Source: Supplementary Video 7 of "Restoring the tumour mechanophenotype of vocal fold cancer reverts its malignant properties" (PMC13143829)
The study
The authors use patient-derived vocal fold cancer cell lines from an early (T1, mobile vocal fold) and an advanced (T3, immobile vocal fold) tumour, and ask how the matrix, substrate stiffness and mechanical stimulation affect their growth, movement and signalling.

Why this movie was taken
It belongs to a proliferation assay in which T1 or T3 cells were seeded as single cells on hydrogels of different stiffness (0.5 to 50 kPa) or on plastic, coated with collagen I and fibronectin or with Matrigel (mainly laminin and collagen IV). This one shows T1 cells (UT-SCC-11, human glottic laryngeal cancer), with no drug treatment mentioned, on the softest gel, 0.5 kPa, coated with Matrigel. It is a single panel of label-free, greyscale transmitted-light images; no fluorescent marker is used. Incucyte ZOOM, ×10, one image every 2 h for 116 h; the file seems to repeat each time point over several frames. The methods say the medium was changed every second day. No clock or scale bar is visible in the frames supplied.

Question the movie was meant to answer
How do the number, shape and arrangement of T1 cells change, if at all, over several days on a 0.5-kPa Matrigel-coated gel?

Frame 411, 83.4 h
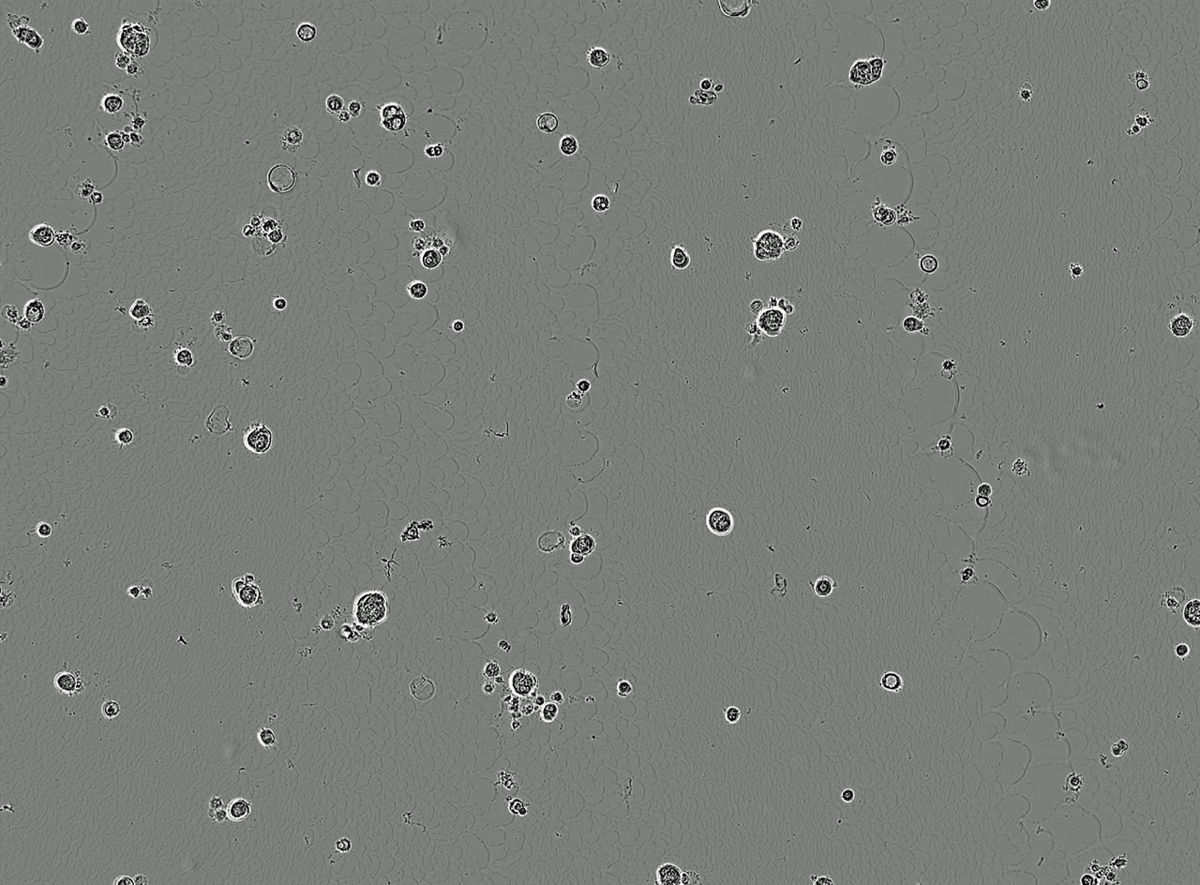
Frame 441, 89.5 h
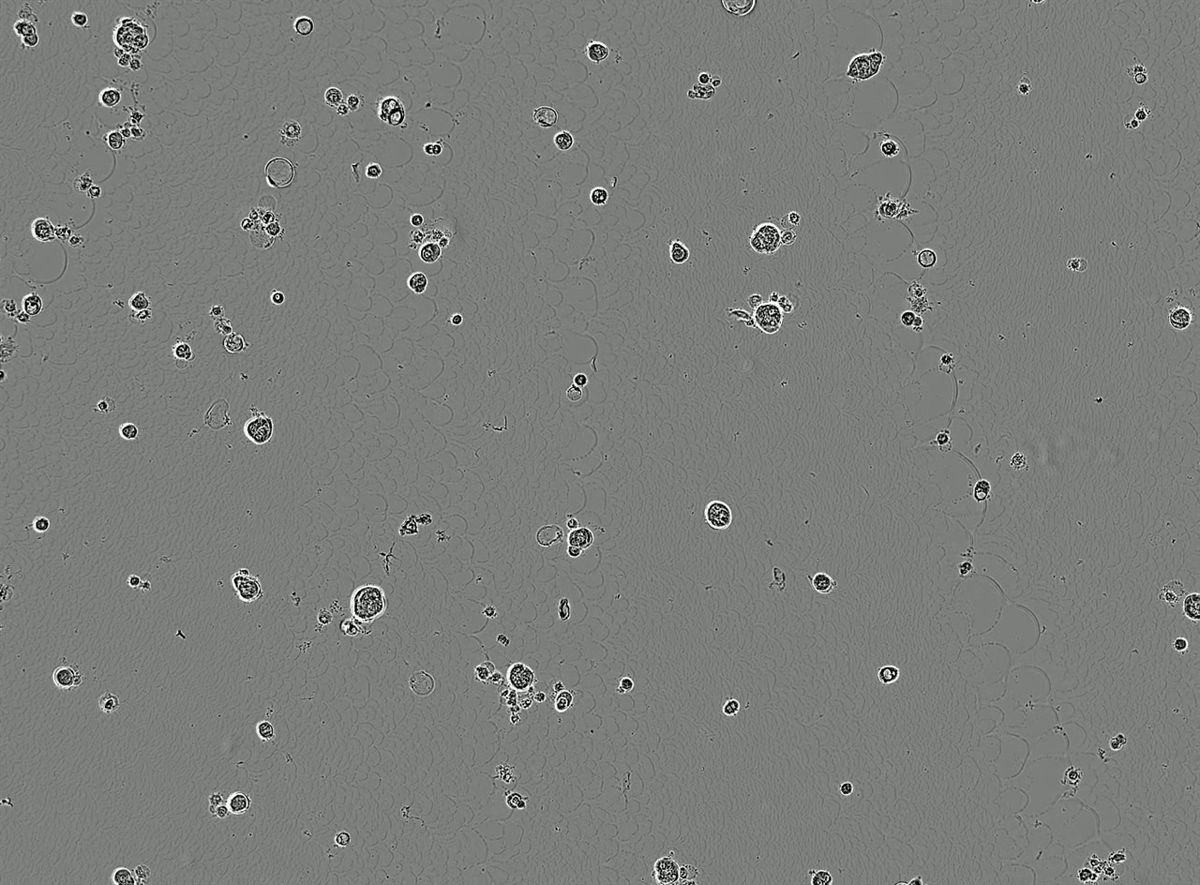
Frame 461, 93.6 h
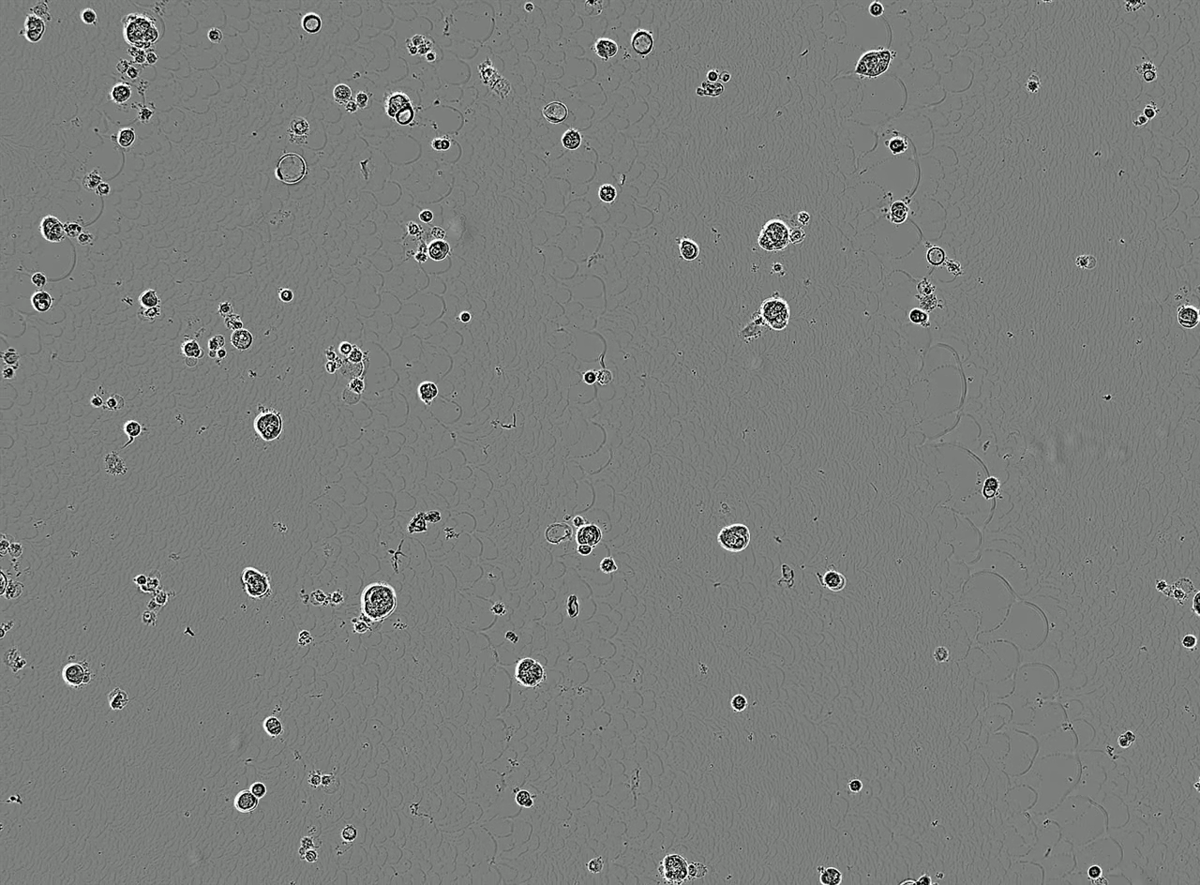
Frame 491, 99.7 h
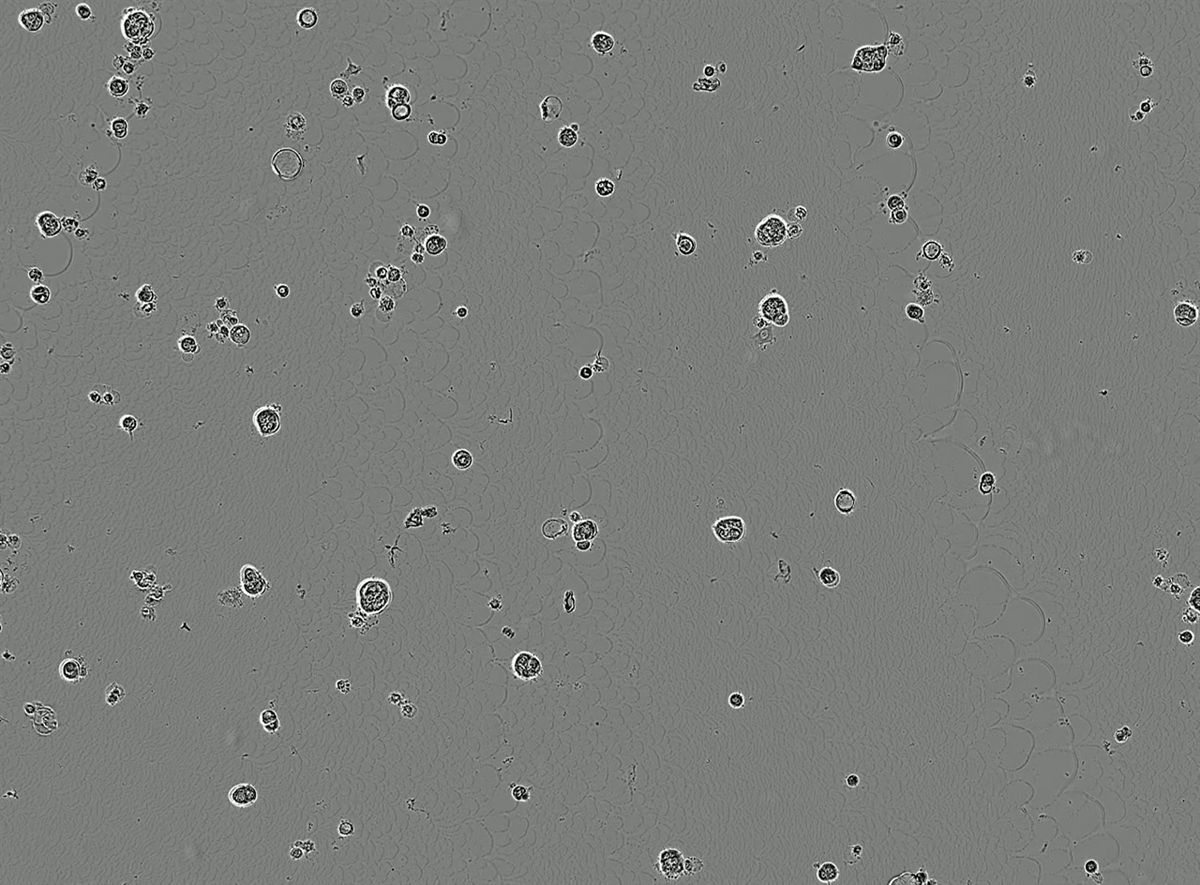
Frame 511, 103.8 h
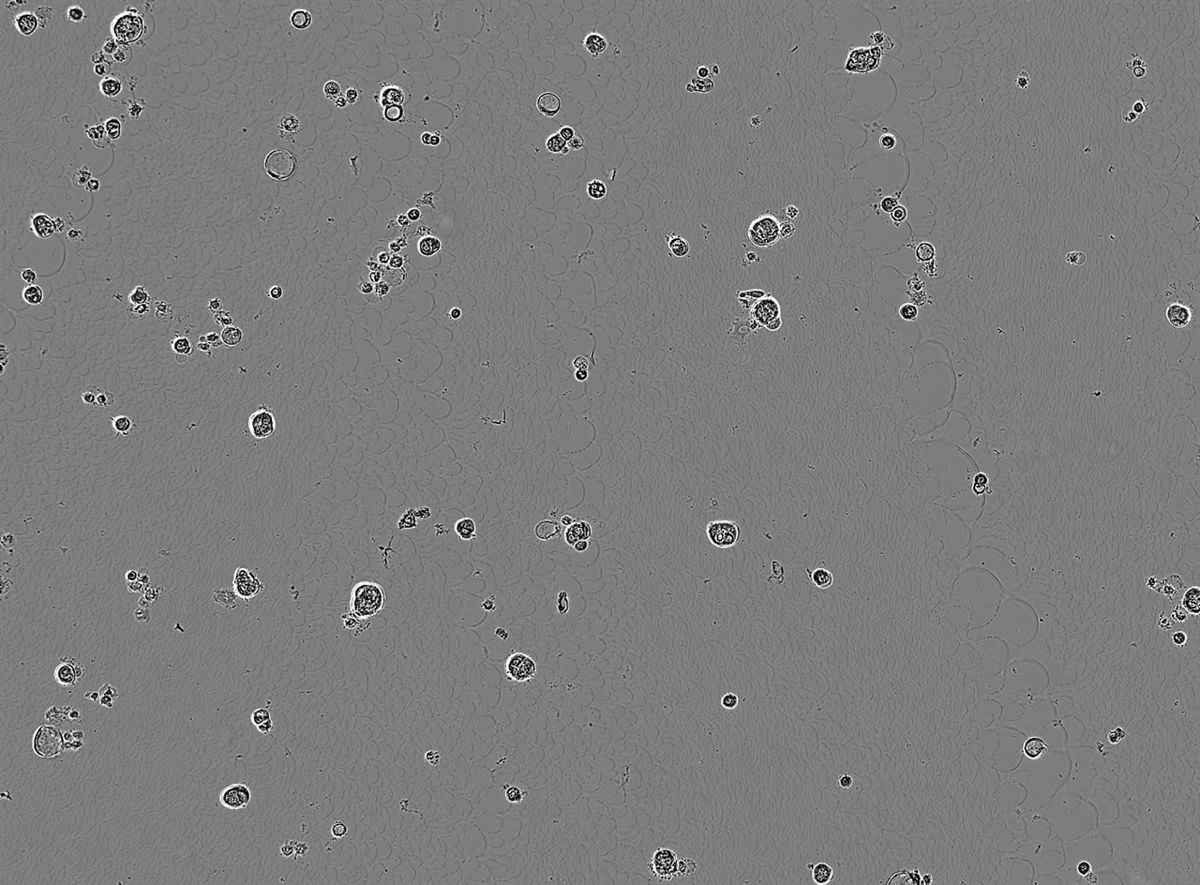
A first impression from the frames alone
Unequal pair becomes one body with an inner outline: possible cell-in-cell invasion (entosis). Seen: a small body touches a larger one at 67-73 h; by about 75-76 h there is one teardrop outline, which carries a darker or ring-like inner contour in many later frames to 116 h. A concentric target-like body also appears left of centre at 99.3-102.6 h. I read the merger as compaction. Known: entosis depends on cadherin contacts and actomyosin tension and is promoted by loss of matrix attachment, conditions resembling those inferred here. Inference: one cell may have entered the other. Ordinary compaction, overlap, a vacuole or a focus effect could give the same contour at this resolution.

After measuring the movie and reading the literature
Small attached cell more likely dies than enters
In one clump of throat-cancer cells on a very soft gel, a small attached body more likely died and came away than entered its neighbour, and the ring later seen inside the clump is too common in these images to prove a cell within a cell.

What is missing comes first: this movie has no death marker, membrane label or depth, and one image every 2 h. The account below concerns one clump and one event. Its shapes are seen; its causes are untested.

The file contains 58 separate images. The larger partner was not a single host cell: it was assembled from several seeded cells by 2-6 h, and by 61-67 h showed at least two internal lobes beside the small left one.

The small lobe is smooth and dark, then irregular and blebby, then small and dense. In the next image the left side is empty and a granular remnant with a clear bubble touches the lower right; one image later it too has gone. An earlier free body can be followed elsewhere, so it is not the remnant. I infer that the remnant is the small body after death. Blebbing followed by ballooning is published for uncleared apoptotic cells, and one body in the T3 movie went the same way.

Several results weaken this. The jump from one side to the other is not seen. My search for other vanished objects found none nearby, but it also missed the remnant itself. Area kept falling after the lobe was gone, from 443 to 376-415 pixels, so the clump was compacting too. Living compaction therefore stays at about 0.22, death or loss at 0.72 and invasion by the small body at 0.06.

The inner outline is visible from about 77 to 102 h. Its ring score ranked 17-33 until about 87 h, then rose to 4 of 38 at about 100 h. In one late image 23 of 42 bodies passed the same mark, as did 3 of 17 groups just after seeding. The score also fires on clusters, and 5 of 10 bodies passed on the stiff gel, so it shows only that ring-like contours are common. The second 'target' body began as one small cell and hollowed out with no visible partner.

Uptake was seen in 0 of 3 other movies, by spot checks only. The paper's searched text does not mention cells inside cells, but Extended Data Fig. 3c shows uncommented concentric actin outlines in T3 bodies and a small ring in a T1 colony. They may be stacked cells. They leave open that one of the two remaining cells enclosed the other, which I put at 0.1. Entosis of detached epithelial cells is established, so nothing new is shown here.

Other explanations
1. Entosis of the small body (0.06). For: separate outline vanishes and an inner contour follows; area is compatible. Against: no partial entry seen; a candidate remnant lies outside at 361; it looked dying.
2. Living compaction of the small body into the clump, without internalization (0.22). For: area shrinks further after 361; compaction is seen in the first hours. Against: outside remnant at 361, unless that is an unrelated drifting dead cell.
3. Cell-in-cell between the two remaining lobes (0.1, a separate question from 1 and 2). For: central round profile with crescent for about 25 h, then a broken-up interior. Against: no membrane or depth information; overlap gives the same view; ring score unexceptional until about 89 h.
4. Vacuole in a single cell (0.3 as a contributor, late images). For: one single cell elsewhere gives a full concentric profile; bright inclusions after 521. Against: inner area textured before 501.
5. Focus or halo (contributor only). For: isolated dim bodies carry an inner C or ring. Against: contour persists over many images and cannot remove the lobe.

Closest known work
Nearest opened: PMC5505699 (passages). About 10% of 16HBE cells form cell-in-cell structures after 8 h in suspension. Same: poorly attached epithelial cells. Differs: labelled cells, confocal, 8-min time-lapse.
PMC10907354 (passages): review of entosis; crescent host nucleus and large vacuole, with prognostic use in cancers including head and neck. Same: concentric look. Differs: nuclei and vacuole resolved.
PMC5216131 (passages): apoptotic cells that are not cleared bleb, then balloon. Same: order of shapes. Differs: cell types, triggers, death assays.
Not opened: PMC5624876 (entosis stages in A431 and MCF7), PMC9280122, PMC7563411.
Left as new: nothing established. Five searches returned no entosis report in vocal fold cells, which is only a gap in a limited search.

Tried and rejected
Area as a test of uptake: both loss and uptake predict a fall of this order. Watershed separation of the small body failed at 331-351 because halos fuse. Halo-free interiors were not closed in most images. Ring score fires on clusters, spots and nuclei, and does not separate soft from stiff gels. Lost-object search missed the remnant itself, so it is weak evidence. First crop misplaced. No calls remained to count bubble deaths across the field or to search the other movies fully.

